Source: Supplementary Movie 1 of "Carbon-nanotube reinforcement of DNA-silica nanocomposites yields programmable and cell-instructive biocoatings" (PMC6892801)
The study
The authors make coatings in which silica nanoparticles and carbon nanotubes are linked by enzymatically grown DNA, vary their composition, and test how cultured cells behave on them compared with standard culture surfaces.

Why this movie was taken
It shows cells on a standard surface, glass coated with poly-L-lysine (PLL), with no composite material; a companion movie shows the same cells on a dried composite film called SC50. The cells are human MCF7 breast cancer cells stably expressing the EGF receptor fused to eGFP (MCF7 eGFP). Green is this receptor, located on the cell membrane, so it outlines the cells; there is no nuclear or other marker. Single panel, live confocal fluorescence imaging, one frame every 36 min, about 40 frames, described as covering 0 to 24 h after seeding. No clock is printed. Scale bar 50 µm.

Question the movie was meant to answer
How do the shape, position and number of MCF7 eGFP cells on a PLL surface change, if at all, during the first day after seeding?

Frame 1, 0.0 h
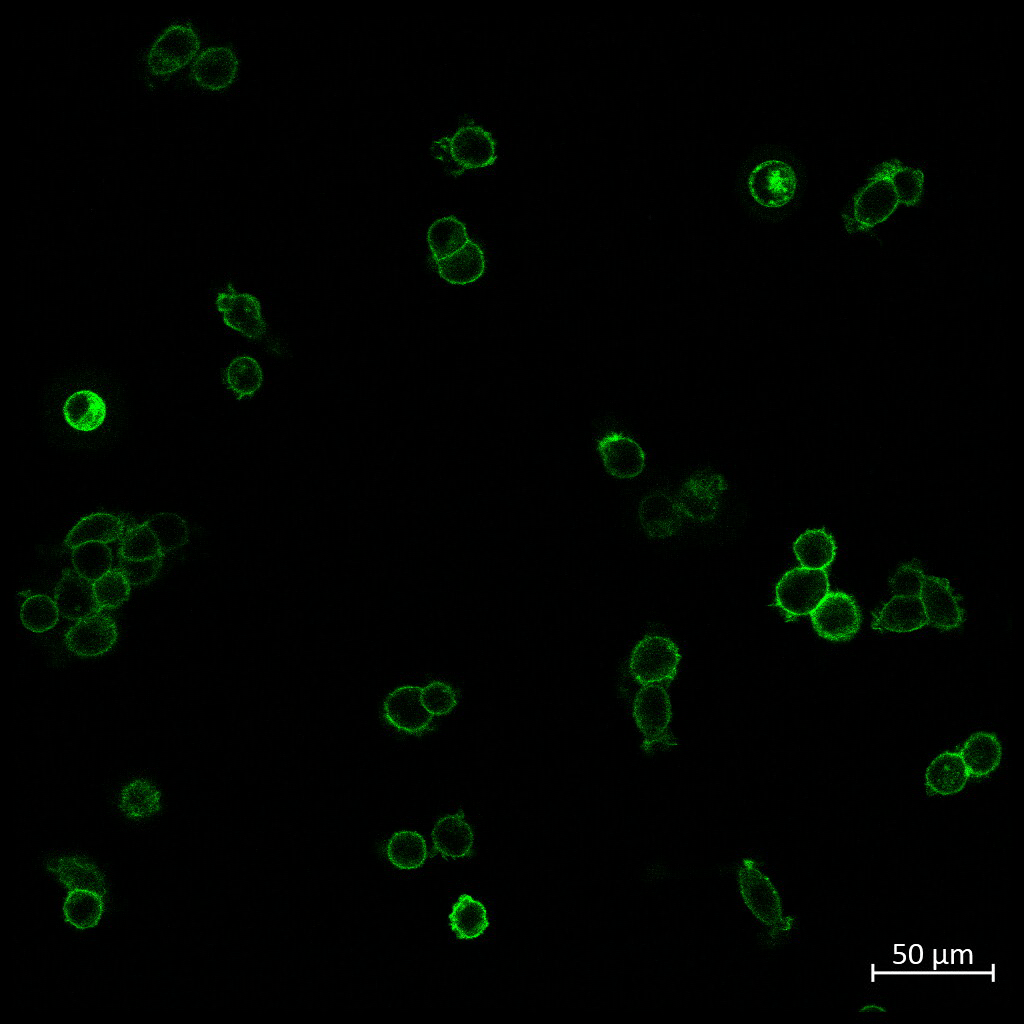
These MCF7 cells are at the start of attachment: most are still rounded, and a few have begun to probe the glass. MCF7 is an epithelial line that normally spreads and, through E-cadherin, gathers into cohesive islands. Polylysine is positively charged and holds the negatively charged cell surface electrostatically, but it offers no specific integrin ligand. Firm adhesion and actin-driven spreading therefore usually depend on matrix proteins adsorbed from serum or secreted by the cells. The movie tests how far this surface lets cells spread, move, cluster and multiply in a day.

EGFR-eGFP traces the plasma membrane as a thin rim around a dark interior, showing roughly 40 cells, mostly 15–20 µm across. Many are single or paired, with one group of about nine, and neighbours already press flat faces together; these may be new contacts, incompletely dissociated clumps or, in some pairs, recent daughters. Ruffled, spiky membrane on some free edges, and a spindle-shaped cell with tufts at both ends, suggest early protrusion. Two smooth, round cells hold strong internal signal, probably receptor in endosomes or the secretory pathway, although stressed cells could look similar. Because this is an optical section, thin lamellae lying on the glass could be missed.

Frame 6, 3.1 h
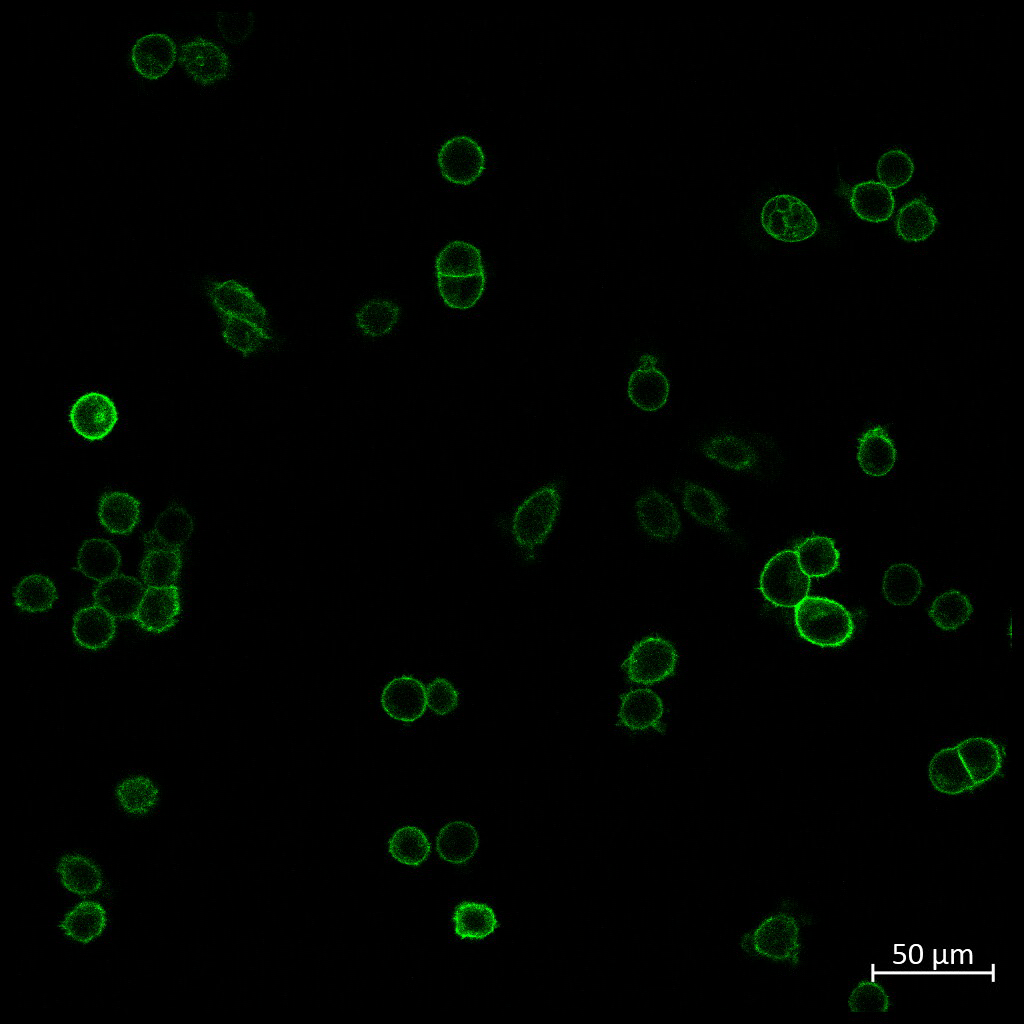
The cells stay loosely held and keep remodelling their contacts, while early spreading on polylysine is drawn back. Around 0.6–1.2 h several elongated central cells were ringed by faint, thin membrane, probably lamellae lying on the glass; by 3.1 h the area of these fringes had fallen to about a third, although a slight shift of the optical section could contribute. The spindle-shaped cell reoriented, drew in its long processes and is now compact with short spiky edges, so protrusions apparently find little lasting grip. Most others remain round.

Contacts go both ways. Two pairs flattened into long, straight shared membranes, probably as cadherin adhesion outcompeted cortical tension, and two formerly separate neighbours joined. Meanwhile, one trio came apart, one member apparently moving past the brighter trio beside it, and the nine-cell group loosened.

A few extra cells appeared, at least two first as dim rims, more consistent with settling or entering the optical plane than division; I see no cleavage furrow. In one of the two cells with strong internal signal, EGFR-eGFP resolved into large rings, suggesting receptor-lined vacuoles, perhaps swollen endosomes or macropinosomes; stress remains possible.

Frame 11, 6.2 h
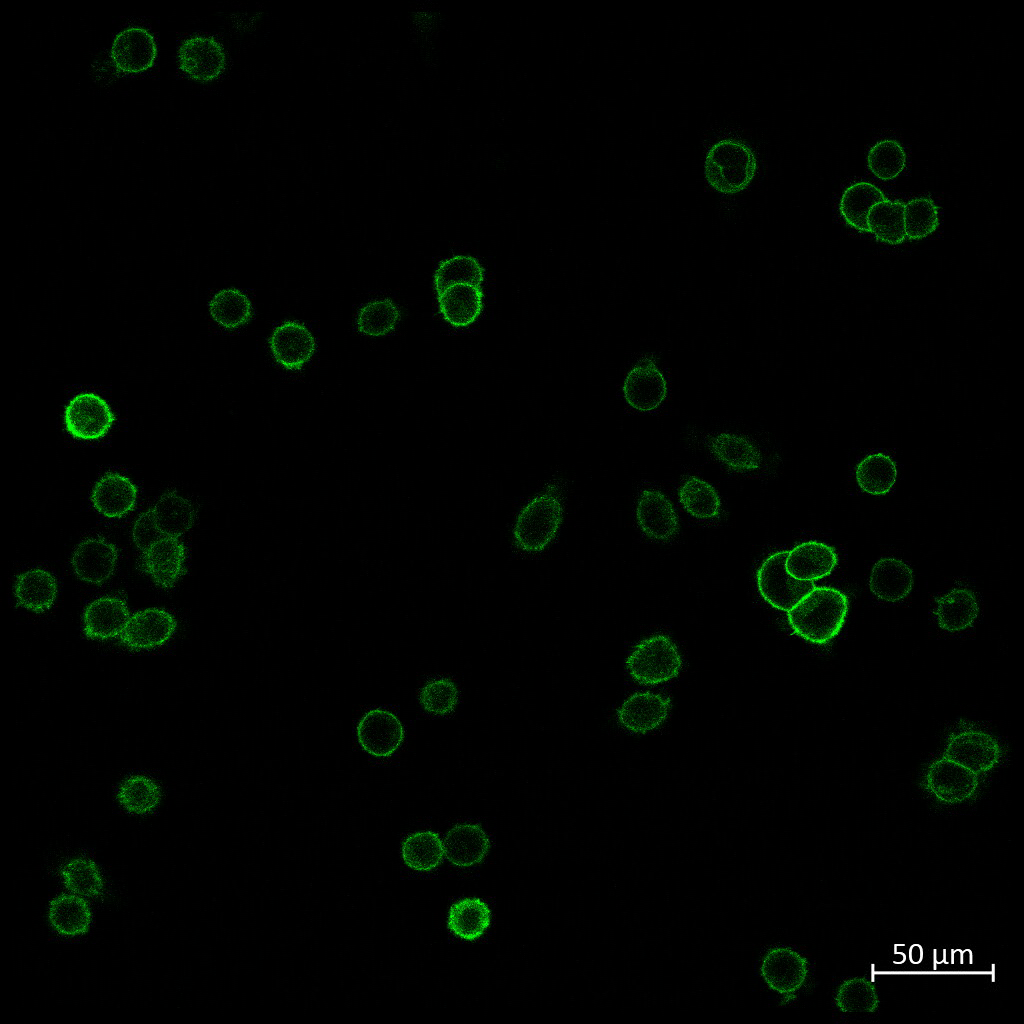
The cells are losing rather than gaining hold on the glass: the faint fringes seen around some central cells have shrunk further, and several cells withdrew their processes. An elongated pair rounded up by 4.3 h and had separated by 4.9 h, and the ruffled cell at the lower edge is now nearly smooth, as if cortical contractility outweighs substrate grip. A solitary round cell left its place by 3.7 h. The left group's central cell, smooth and about 20 µm across at 5.5 h, is gone by 6.2 h with only a wisp of membrane nearby; detachment, exit from the optical plane, or a division out of plane could each explain that.

Two cohesive groups now have curved contacts: in the vertical pair and the brightest trio, a rounder cell indents its neighbour, which caps it. Unequal cortical tension or one cell climbing over another could explain this; entosis is typically triggered by loss of matrix attachment and also occurs in MCF7 (PMC5505699), but no engulfment is visible.

In the vacuolated cell, the EGFR-lined rings became fewer and larger, probably by fusion. The count stays near 46; a fourth cell emerged dimly within the upper-right group, without visible cleavage.

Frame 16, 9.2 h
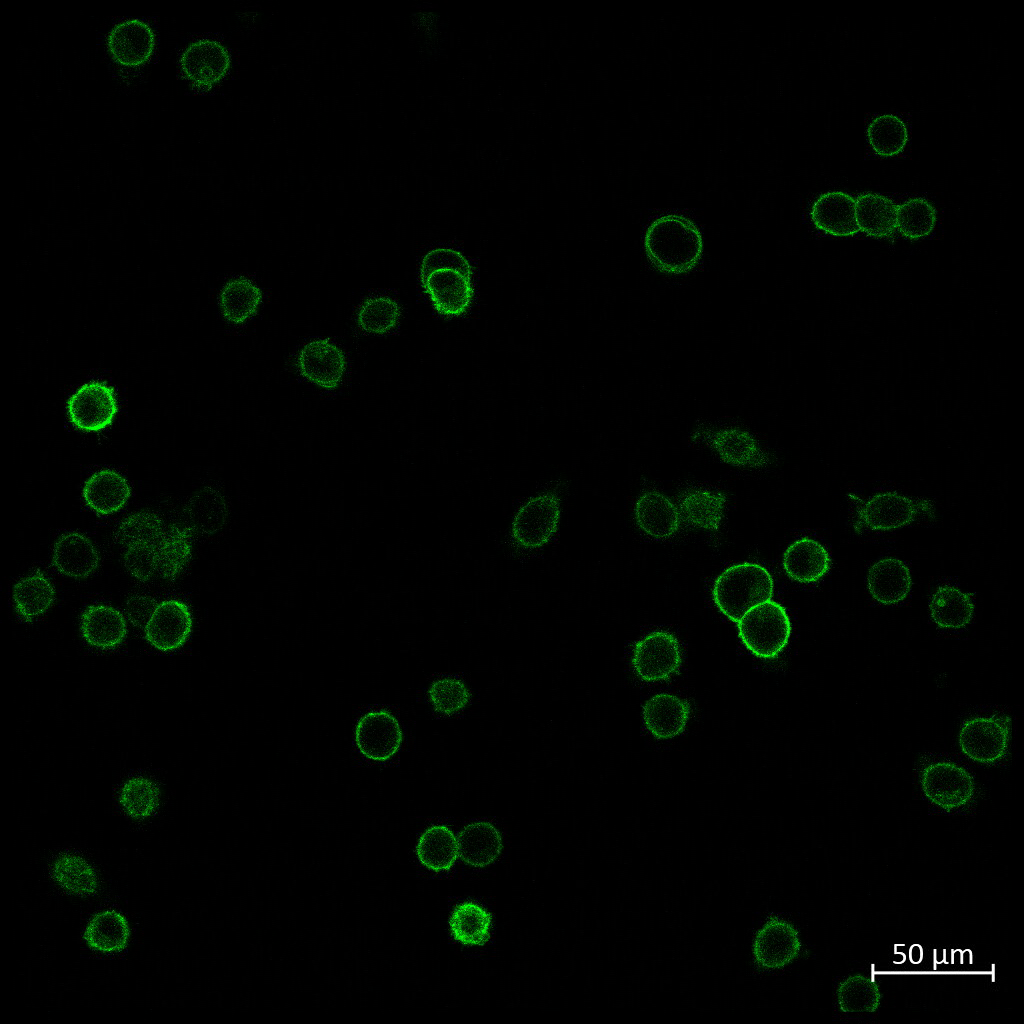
The cells are now letting go of one another more than joining, while a few regain polarity. The brightest trio released its indenting cell intact by 7.4 h, and the neighbours it left rounded up. So that curved contact was reversible adhesion, not progressing engulfment. In the vertical pair, however, the upper cell still caps the lower. Three other pairs, at the right edge and in both left groups, came apart.

A solitary cell on the right, smooth at 6.2 h, put out and moved small tufts from 6.8 h, then by 9.2 h had elongated with tufts at both ends; the elongated cell above the central pair also re-extended its processes. This suggests actin-driven probing, perhaps helped by secreted matrix, but not broad spreading. One member of a re-formed central pair looks angular and granular, probably because the section grazes membrane nearer the glass.

Where the left group's roughly 20 µm cell had been, one round cell about 15 µm wide lay by 6.8 h and a second of similar size beside it by 7.4 h. They could be its daughters, but no furrow was captured and both may simply have entered the plane.

The vacuolated cell now holds one vast compartment pressing its cytoplasm into a thin rim. It shifted about 40 µm, mostly after 7.4 h, probably drifting while poorly anchored. A bleb-bearing cell touched that elongated cell, then vanished by 8.0 h. The count stays near 46.

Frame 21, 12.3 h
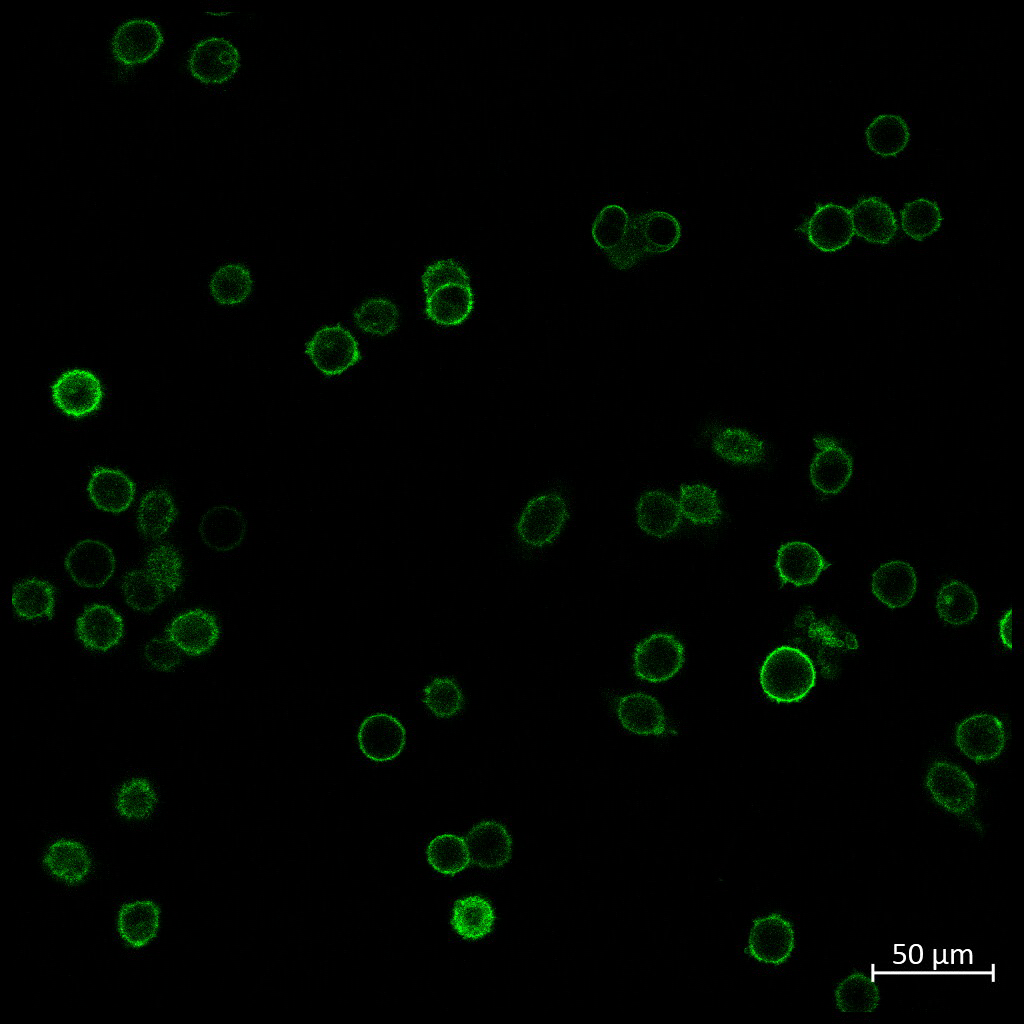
One large cell abruptly loses its smooth outline, while the others probe the glass without spreading. The two large, bright cells held contact until 11.7 h, but by 12.3 h only the lower shows an intact rim, and a cluster of small EGFR-lined vesicles lies about 15 µm to one side of its partner's place. Such a change within one 36 min interval fits vigorous blebbing with the cell body out of the optical plane, as well as apoptotic fragmentation or rupture. No death marker separates these, so death is possible but not shown.

The vacuolated cell is deteriorating more clearly: its single compartment gave way to two large EGFR-lined rings beside a faint, shrunken body. They may be divided vacuoles or large blebs, so the earlier stress reading gains support.

The newly polarized cell on the right retracted its tufts and touched a smooth neighbour by 9.8 h, touched another cell by 10.5 h, then moved away with a fresh tuft at its far end, so both contacts were brief. Two other cells extended processes, while the elongated cell above the central pair shortened. The upper-right trio lost its end member, but the vertical pair still holds. The count stays near 46–48, without visible division.

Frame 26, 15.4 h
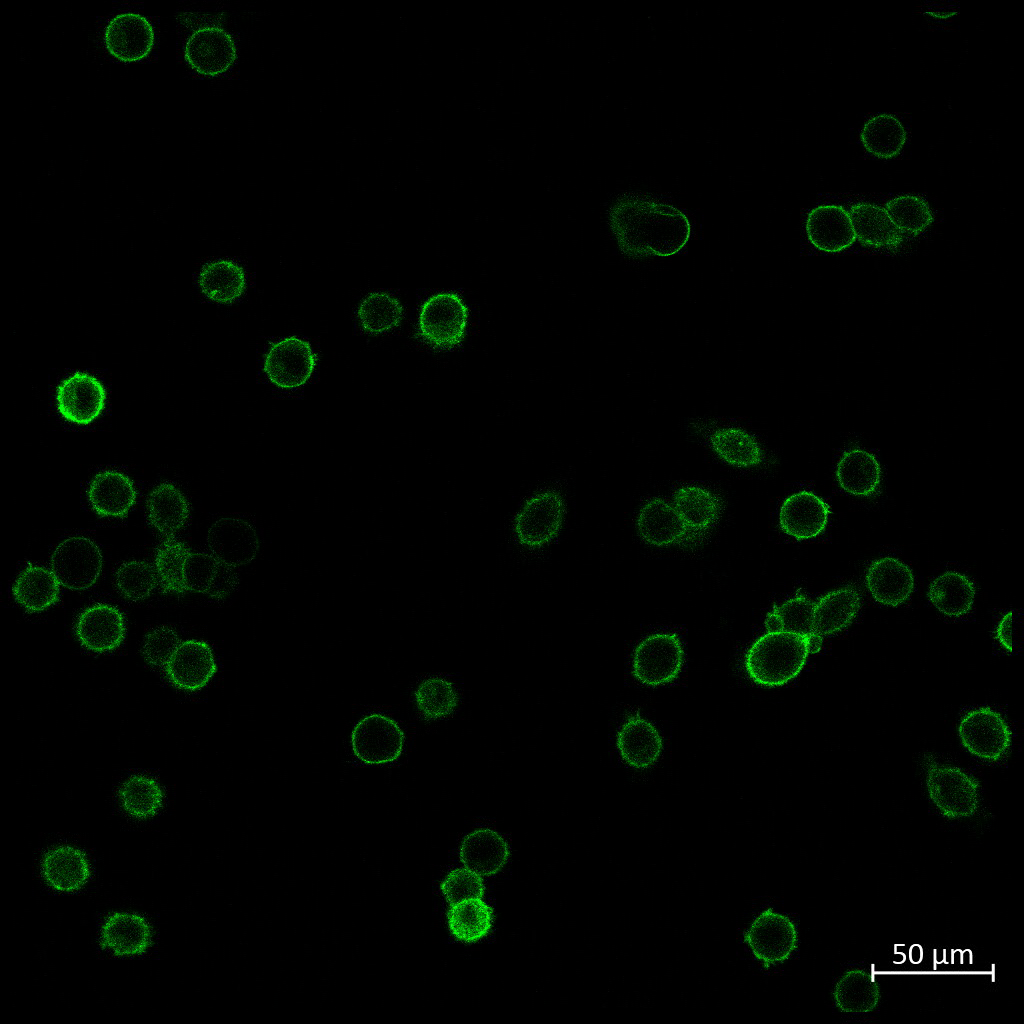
The cells keep swapping contacts without firm anchorage. An intact, smooth-rimmed cell pressed against the large bright cell by 12.9 h, where its partner had been, so the vesicles at 12.3 h do not establish that the partner died: it may have been blebbing vigorously, or another cell may have taken its place. Small EGFR-lined blebs or vesicles reappeared there by 14.8 h, and by 15.4 h two adjoining lobes or cells sat against the bright one. Division is possible, but no furrow was captured, so lobing of one cell or arrival of a neighbour remains open.

The vacuolated cell's rings merged, separated and merged again, showing that its membrane still remodels despite probable stress. In the vertical pair, the capping cell turned granular, then disappeared by 13.5–14.2 h. The remaining cell shows no inner membrane ring, so the cap more likely slid out of the optical plane than was engulfed.

The upper-right trio re-formed and the lower cells made a chain. Beside the left cluster, two dim, equal cells about 15 µm wide came into view at 14.2 h against a dim one of about 19 µm; they might be recent daughters, but their division was not seen. Several cells withdrew their tufts; none spread broadly.

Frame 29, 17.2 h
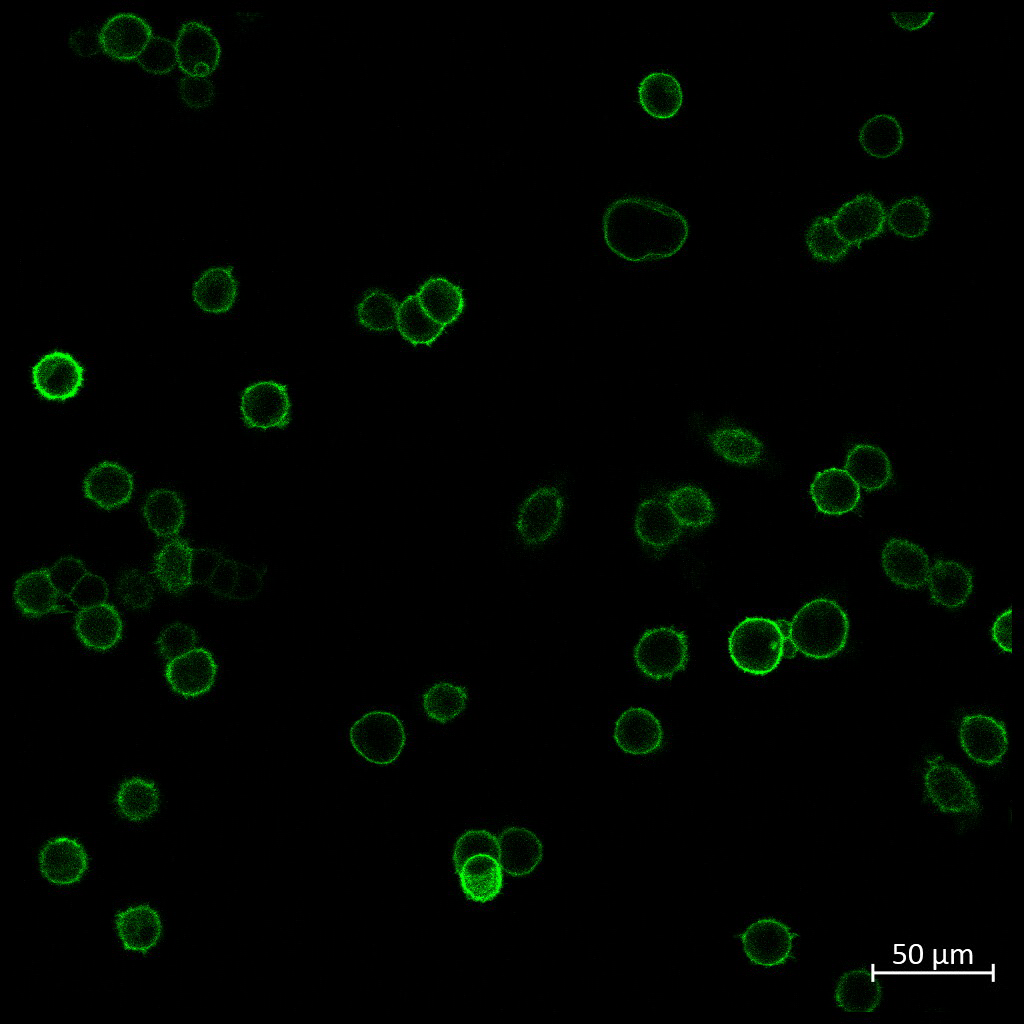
The cells are gathering into small clusters while staying round, so cell–cell contact is gaining where grip on the glass is not. Two pairs joined on the right and dim cells collected around the upper-left pair, while a bright cell that appeared by 16.6 h probably settled or drifted in. About 55 profiles are visible.

The two bodies against the large bright cell had become a single oval by 16.0 h, then one round cell about 24 µm across. They were probably lobes of one blebbing cell, though a regressing cleavage furrow or fusion is possible.

Division may be starting to contribute. Between 15.4 and 16.0 h two large, smooth, dim cells of the left cluster, each about 20 µm wide, both lost their outlines. One gave way to blebby membrane and then two adjoining cells of about 15 µm, near the size expected from halving its volume; the other gave way to a smaller ring and a granular body. No furrow was caught, so replacement by other cells cannot be excluded.

Below the bright member of the former vertical pair, granular membrane appeared from 15.4 h and became a nearly full-sized cell by 17.2 h, probably the hidden cap sliding back into view rather than a daughter.

The bright cell of the lower chain now overlaps its neighbour, without clear engulfment. The vacuolated cell's compartments form one outline about 35 µm long, with almost no cytoplasm visible.

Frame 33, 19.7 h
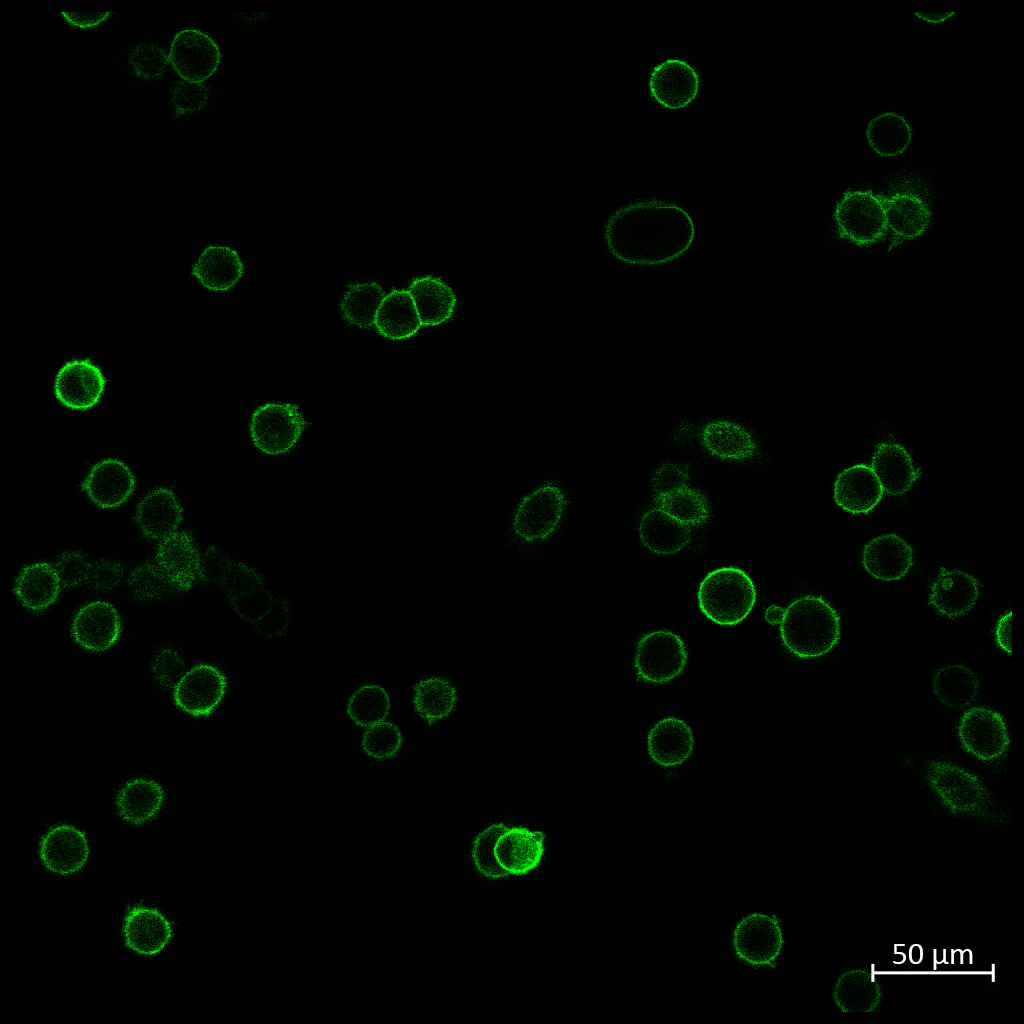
One cell has almost certainly divided, the clearest case so far, showing that some weakly held cells can still grow and cycle on polylysine. The smooth, solitary cell left of centre had widened gradually to about 21 µm; its round shape alone does not mark mitosis, since most cells here are round. It became slightly angular at 18.5 h, and by 19.1 h two touching cells of about 16–17 µm lay in its place, close to the size expected from halving its volume. No furrow was captured, and there is no chromosome marker. The daughters stay paired and round.

Elsewhere adhesion remains reversible. The two large bright cells, linked through small EGFR-lined blebs or vesicles, parted after 19.1 h; the brighter moved away while one vesicle stayed on its partner. The right-edge pair separated too, and a dim cell appeared nearby. In the lower chain one cell of about 19 µm left view, while the bright cell still overlaps its neighbour without shown engulfment.

The vacuolated cell is now a smooth, almost empty oval, consistent with irreversible swelling. About 55 profiles remain, so arrivals and losses mask one division; none has spread broadly.

